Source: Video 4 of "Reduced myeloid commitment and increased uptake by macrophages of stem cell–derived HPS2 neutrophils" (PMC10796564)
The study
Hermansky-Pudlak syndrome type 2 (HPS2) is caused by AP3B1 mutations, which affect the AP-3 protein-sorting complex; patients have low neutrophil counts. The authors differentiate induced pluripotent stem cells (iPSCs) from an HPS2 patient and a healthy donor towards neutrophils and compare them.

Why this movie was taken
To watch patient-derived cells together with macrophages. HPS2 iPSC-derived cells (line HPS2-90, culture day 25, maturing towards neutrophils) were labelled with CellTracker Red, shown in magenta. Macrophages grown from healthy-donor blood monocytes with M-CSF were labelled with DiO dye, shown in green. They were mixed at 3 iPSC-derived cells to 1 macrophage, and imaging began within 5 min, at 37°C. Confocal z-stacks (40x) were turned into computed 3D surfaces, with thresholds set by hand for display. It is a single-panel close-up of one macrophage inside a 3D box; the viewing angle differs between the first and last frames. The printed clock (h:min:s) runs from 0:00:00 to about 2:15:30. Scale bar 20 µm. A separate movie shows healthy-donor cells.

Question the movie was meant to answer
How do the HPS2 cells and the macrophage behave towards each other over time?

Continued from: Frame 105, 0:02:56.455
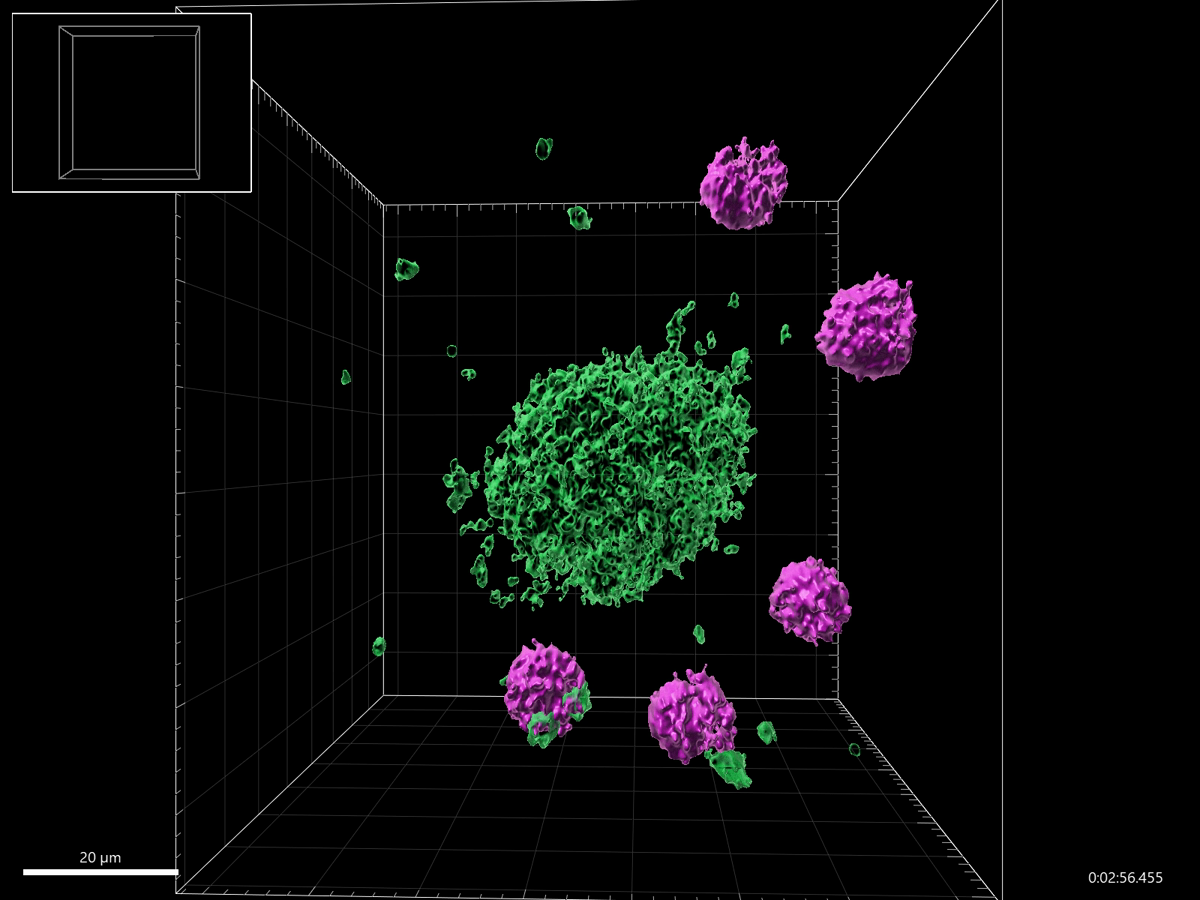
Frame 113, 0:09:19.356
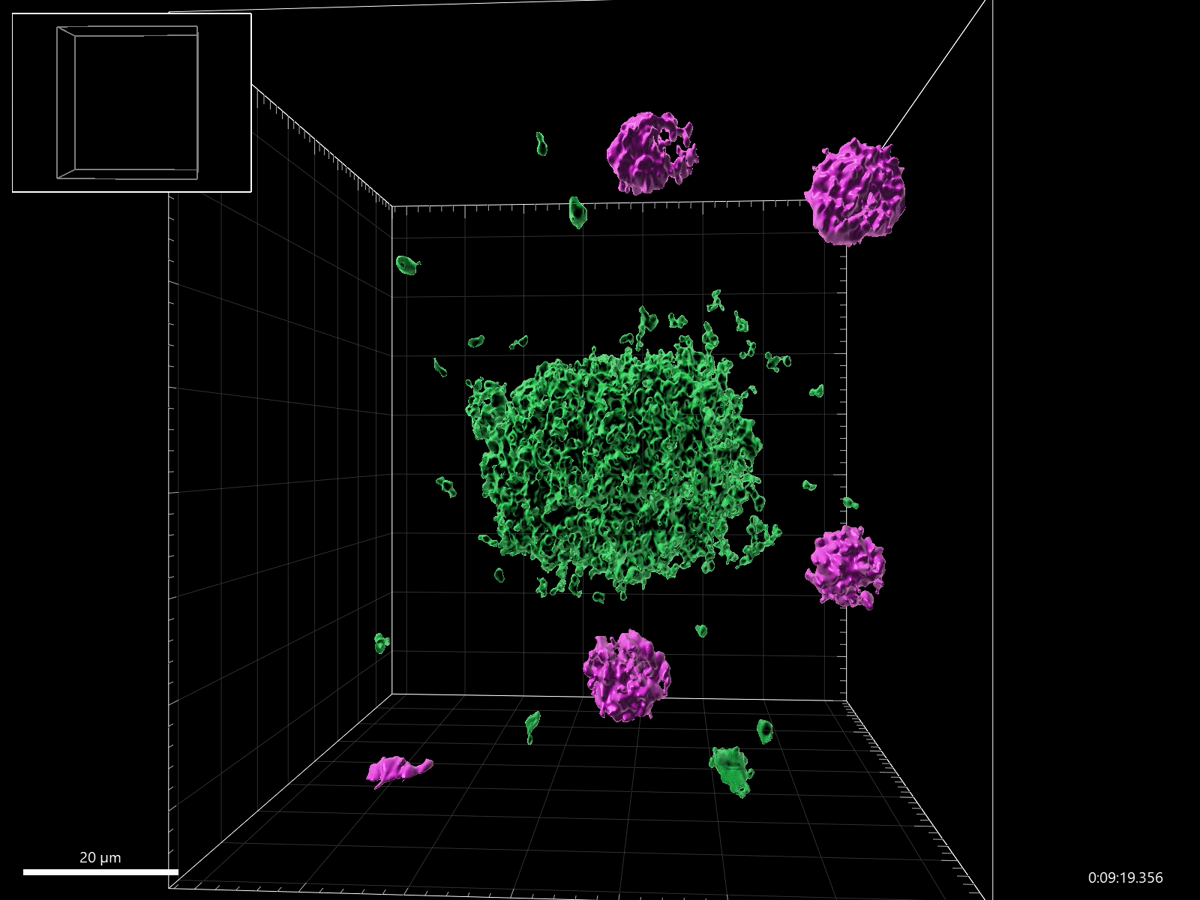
The HPS2 cells are wandering independently, probably by active crawling, while the macrophage stays put and holds none of them. Neighbours move roughly 5-20 µm in different directions over six minutes, and one of the two lowest cells doubles back before nearing the macrophage's lower edge. Such paths argue against uniform medium flow, though the rounded surfaces show no clear leading edge. The other lowest cell moves away and now leaves only a sliver at the volume boundary; it has probably been cut off, not fragmented.

That departing cell carried its DiO-positive patch along while still in view, so the patch was probably attached: adhered debris, or membrane transferred during an earlier contact. The DiO clump beside its neighbour stayed behind, so this was mere proximity.

The macrophage's outline becomes squarer and its small edge pieces rearrange, as expected of ruffling, but no cup forms. Gaps separate its body from every HPS2 cell.

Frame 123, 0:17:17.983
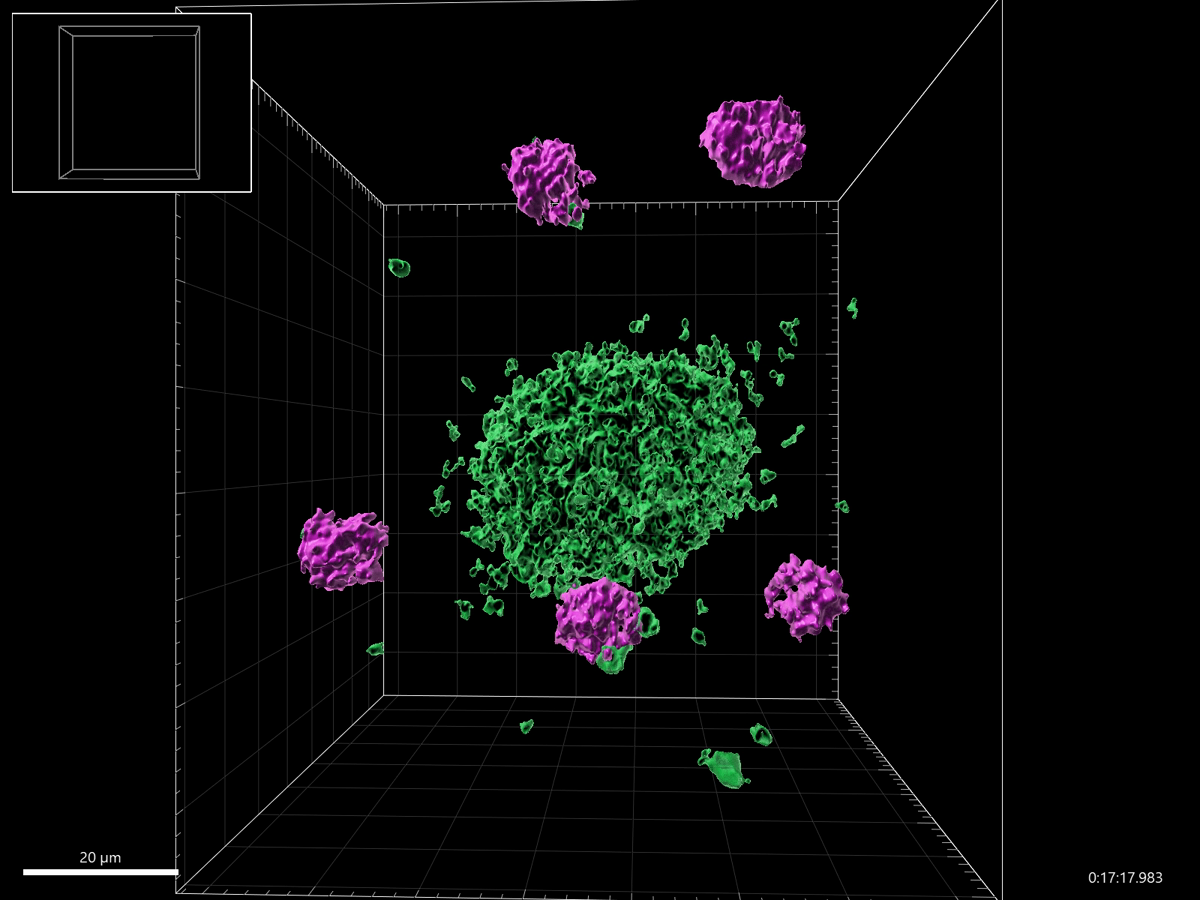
The HPS2 cells keep moving independently, probably by crawling, and one now reaches the macrophage's margin. The cell that had left only a sliver at the volume boundary comes back whole, confirming it was cut off rather than fragmented. It then turns towards the macrophage, covering roughly 20 µm in the last four minutes, within the range of amoeboid leukocyte migration. It now overlaps the macrophage's lower edge, so first contact is likely, though a depth gap could be hidden here.

Its DiO-positive patches travelled with it throughout, strengthening the case that they are attached. They sit away from the new interface, so they are not a phagocytic cup closing around it. Whether the approach is chemotaxis or chance is open: a neighbour skirted the same edge and moved away without being held.

The macrophage stays in place and becomes rounder, while its edge pieces rearrange. No HPS2 cell has been engulfed.

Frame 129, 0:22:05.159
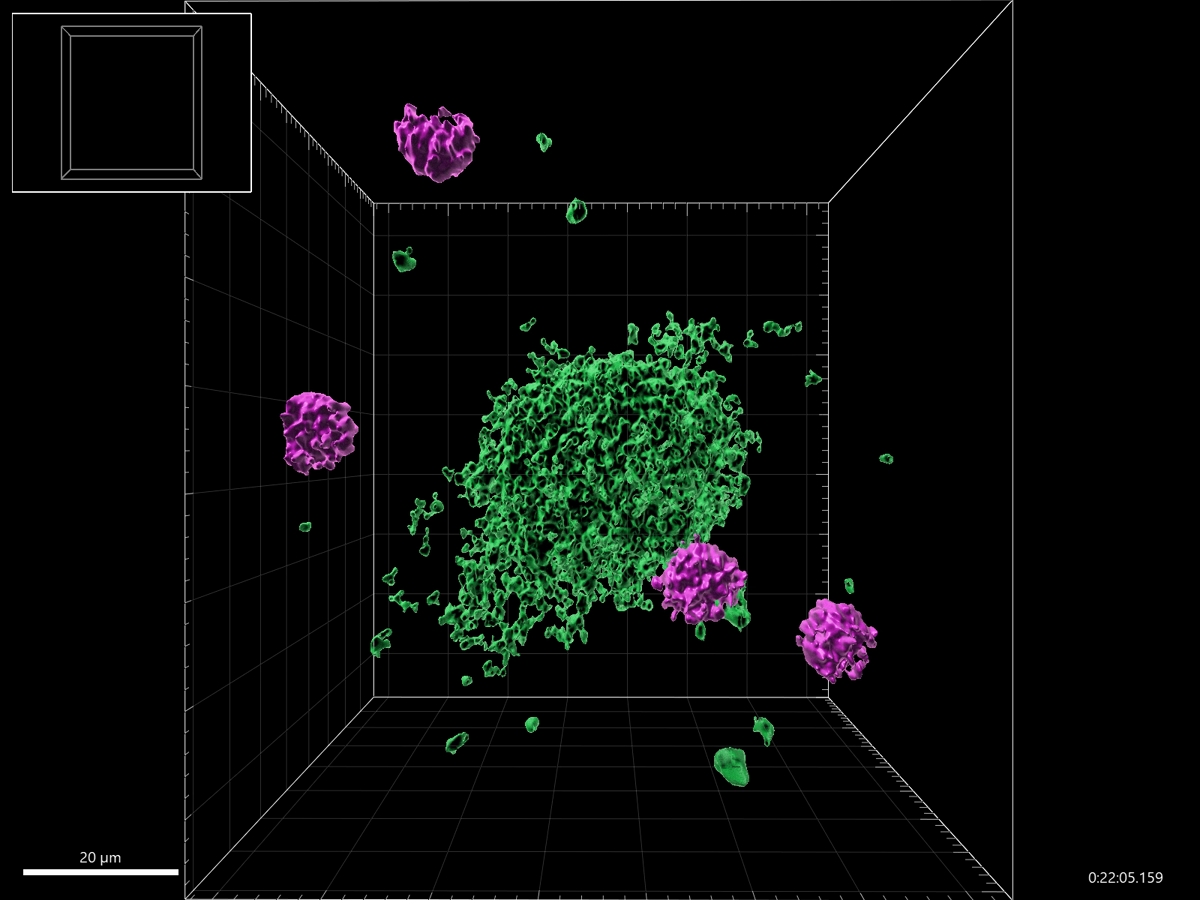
The HPS2 cell at the macrophage's margin moves along it without being captured, travelling roughly 14 µm around the lower edge in under five minutes and keeping its rounded shape. It overlaps the margin throughout, so contact is probably maintained, though loose and mobile rather than firmly tethered. Its DiO-positive patches travel with it on the side facing away from the macrophage, and no cup rises around the cell.

The macrophage, meanwhile, stops being round. Its far lower margin, next to where the HPS2 cell first touched, gains scattered DiO pieces and then fills out into a broad lobe about 10 µm long, probably an actin-driven lamella. The lobe spreads away from the departing cell, so it looks more like spreading than pursuit.

Other HPS2 cells keep wandering. One leaves the imaged volume, its surface truncated before it vanishes, so it was not ingested. Its neighbour moves off from a DiO fragment that stays behind, showing that this fragment was not attached.

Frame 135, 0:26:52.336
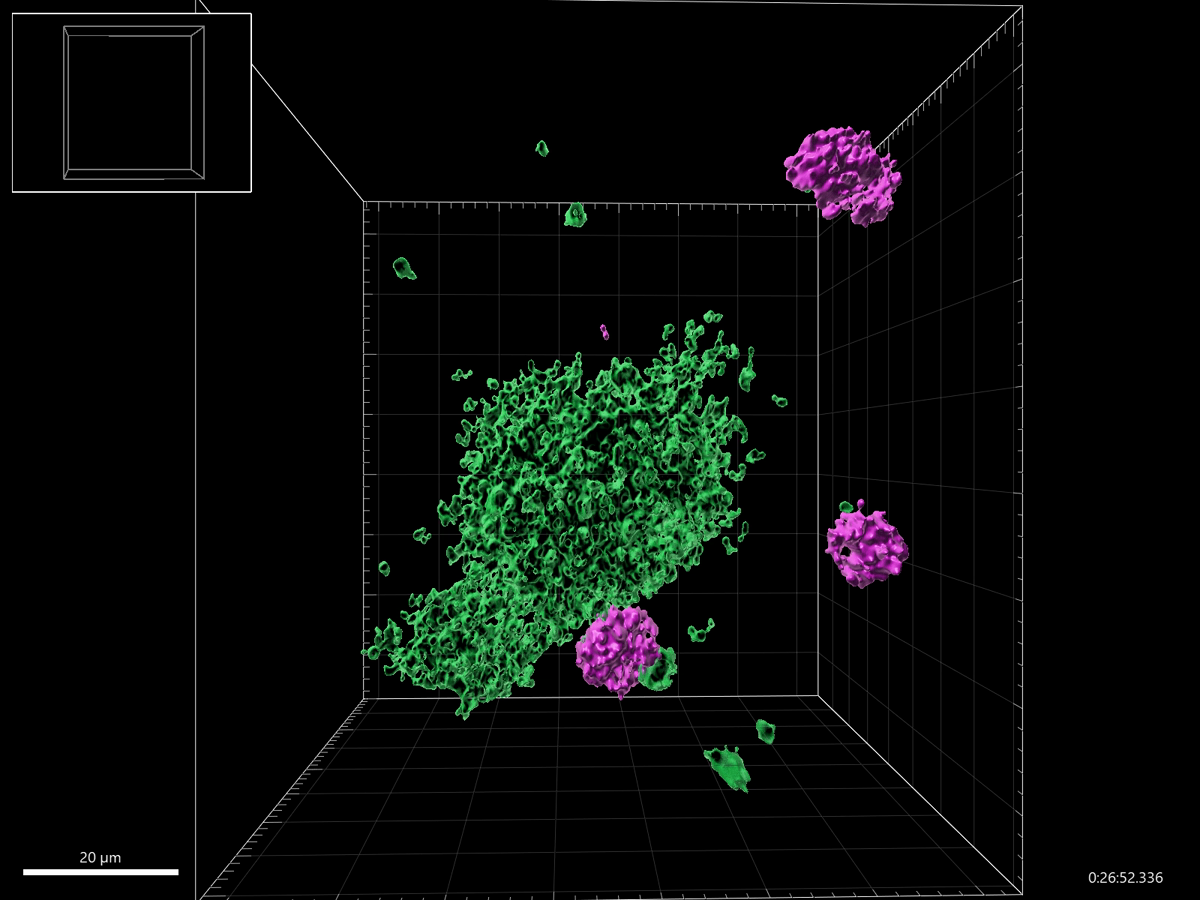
The macrophage is polarising: the lobe at its lower margin grows into a dense extension about 15-20 µm long while the cell body stays in place. Its scattered DiO pieces merge into continuous meshwork, as expected if an actin-driven lamella thickened enough to pass the threshold.

The HPS2 cell at the margin first moves a few micrometres further along it, then turns and travels roughly 17 µm back, in about three minutes, to the base of this lobe. Still rounded, it now sits in the angle between lobe and body, probably in loose contact. Its DiO-positive patch follows on the side away from the macrophage, so it still looks like carried material, not a cup. Small, brief CellTracker projections appear on this cell earlier, perhaps short protrusions or blebs.

Other HPS2 cells keep wandering: two leave view, at least one cut off at the volume boundary, while a newcomer enters, two-lobed and either elongated or paired. A CellTracker speck beyond the macrophage's upper edge is too small to show uptake.

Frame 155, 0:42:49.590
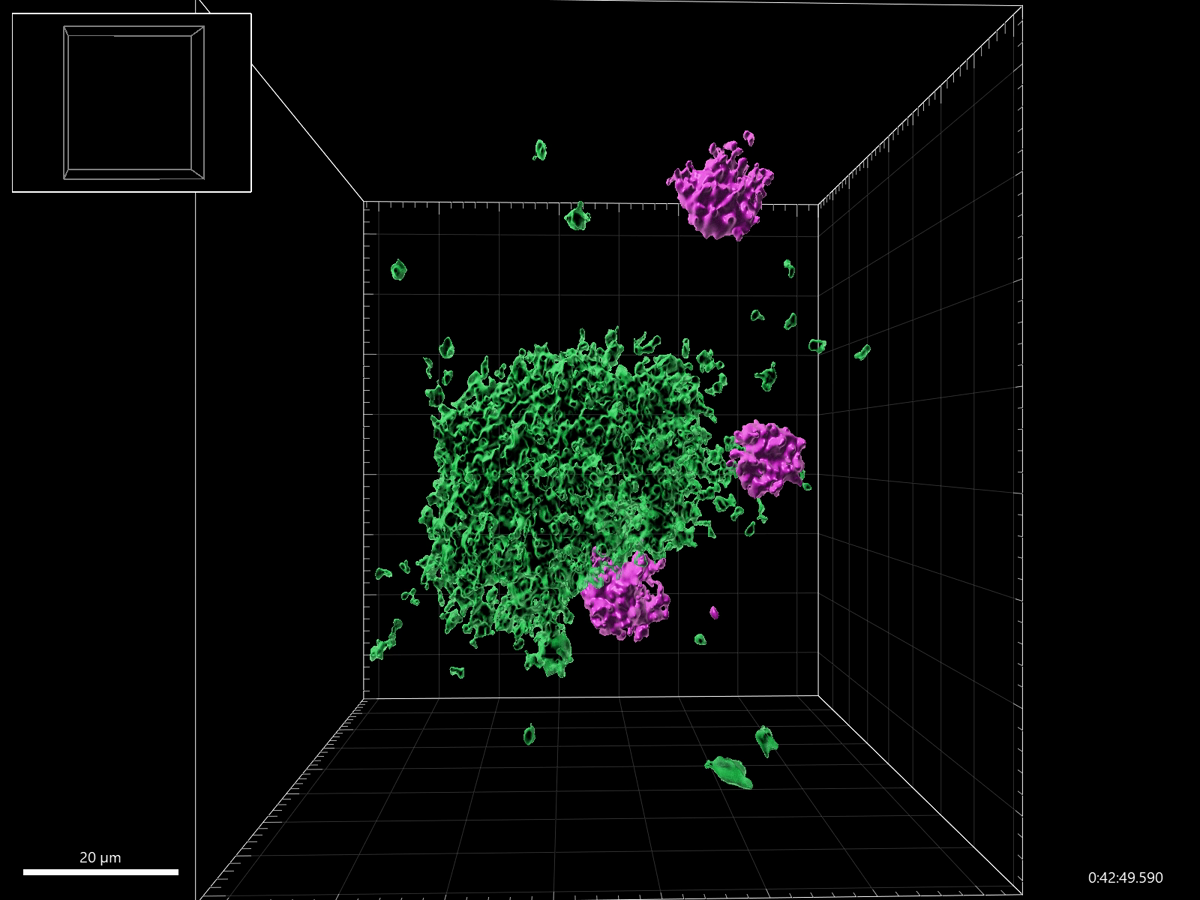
The macrophage now has two HPS2 cells at its margin, while its earlier polarity collapses. The lower lobe's tip retracts, leaving a few DiO pieces behind, and the angle between lobe and body partly fills in. The macrophage has probably redistributed its cytoplasm and cortex into a broader shape.

The lower HPS2 cell briefly stretches out with a tail-like knob at one end, strengthening the case for amoeboid crawling, then rounds up and settles about 7 µm closer in. Its upper edge now interdigitates visually with macrophage membrane, suggesting close contact, but most of the cell remains exposed. A DiO ring resembling its carried patch appears against the macrophage's lower margin while the old site empties, so that material may have been handed over.

A second HPS2 cell approaches the flank, backs off and returns, so contact remains reversible. Near the two-lobed newcomer a further HPS2 cell comes into view at about 0:38, first as a sliver at the volume edge some 27 µm away, so it is probably a separate arrival rather than half of a pair that split. Neither marginal cell is engulfed.

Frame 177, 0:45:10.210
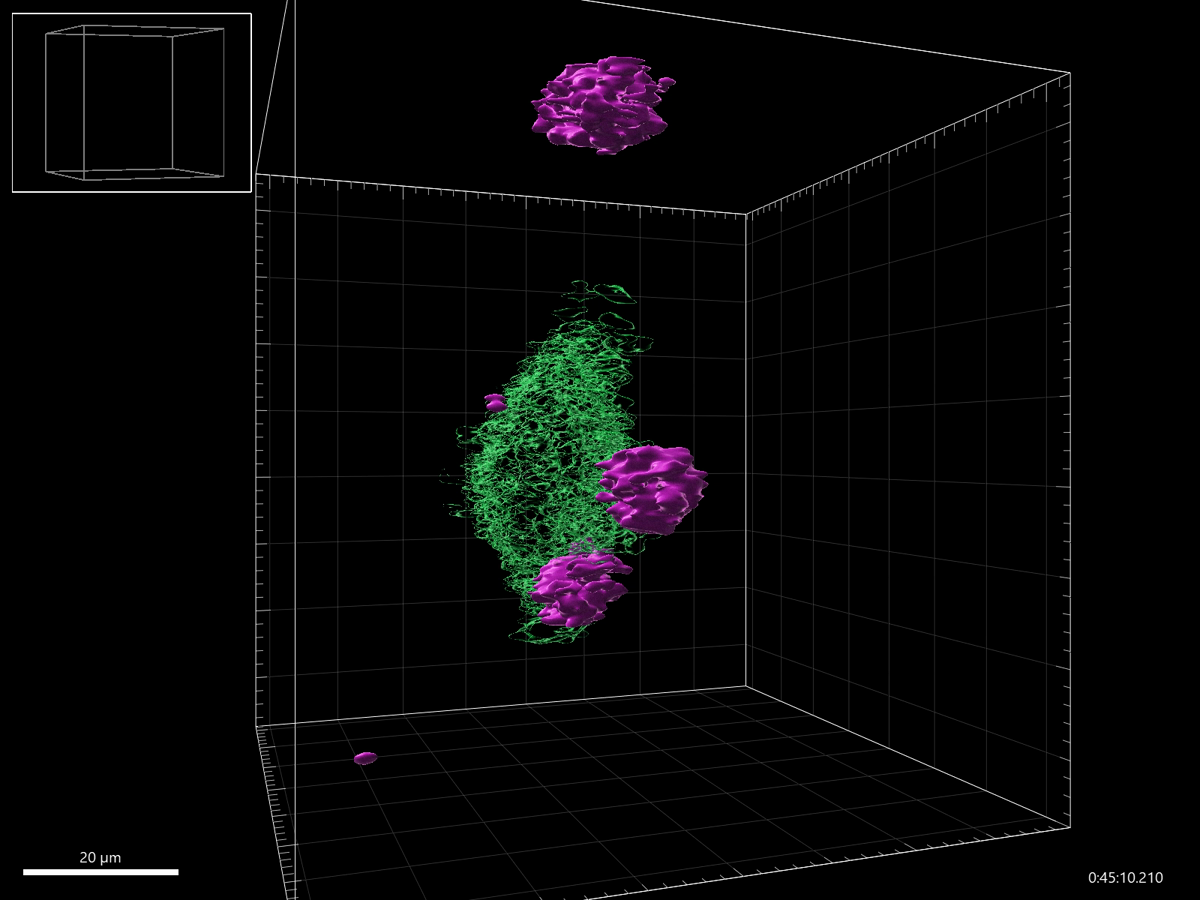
The two marginal HPS2 cells now behave differently. The flank cell moves about 8-9 µm away, opening a clear gap, so its contact was brief and reversible. The lower cell barely moves, as expected if it is tethered, though it could simply be pausing. The clock then holds while the viewpoint turns, so the flank cell's later overlap with the macrophage is line-of-sight.

The lower cell stays against the macrophage's margin as the angle changes and shares its depth, which strengthens the case for real contact. Some membrane meshwork overlaps its upper edge, perhaps an early wrap, but most of the cell is exposed and no closed cup is visible. The CellTracker speck that crosses the macrophage emerges on its other side, so it is outside, not ingested.

Nearly all distant DiO bodies vanish together, more likely from display filtering than macrophage uptake. That fits their equally sudden appearance when the clock first started.

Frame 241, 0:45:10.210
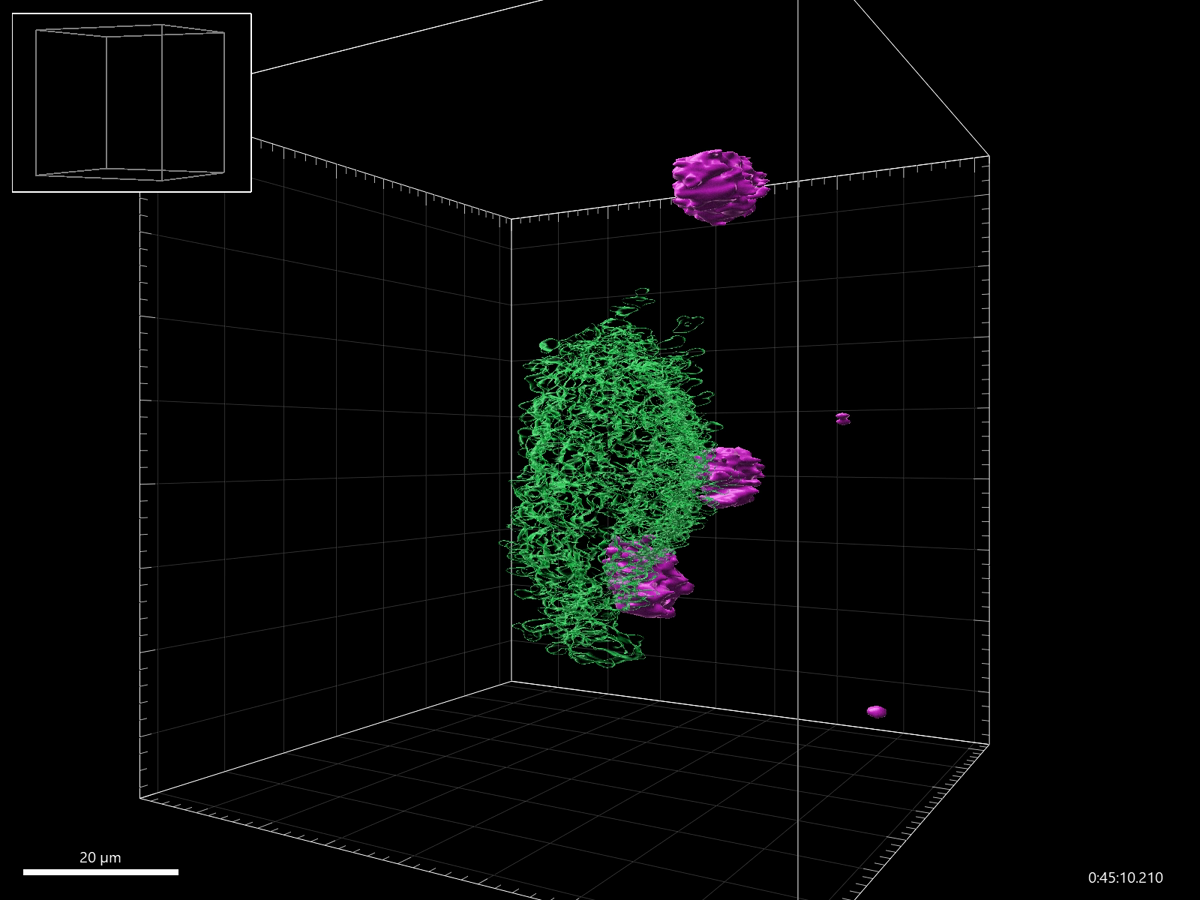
The cells have not acted, as the clock holds at 0:45:10 and only the viewpoint turns, but the turn clarifies the two encounters. The lower HPS2 cell stays against the macrophage from every side, seated in a shallow recess between its body and lower lobe, so close contact is now more likely than line-of-sight overlap. The recess could be an early phagocytic cup or simply a fold where the cell has lodged. Most of the HPS2 cell remains exposed in the face-on views, and the membrane that seems to cover it from behind is the macrophage lying in front, so engulfment is not shown.

The flank cell is clearly separate face-on, with only small DiO pieces near the gap, perhaps ruffle tips. The CellTracker specks also lie outside the macrophage. Its mesh shows no whole labelled cell inside, so nearly 45 minutes of co-culture has produced contacts but no visible uptake.

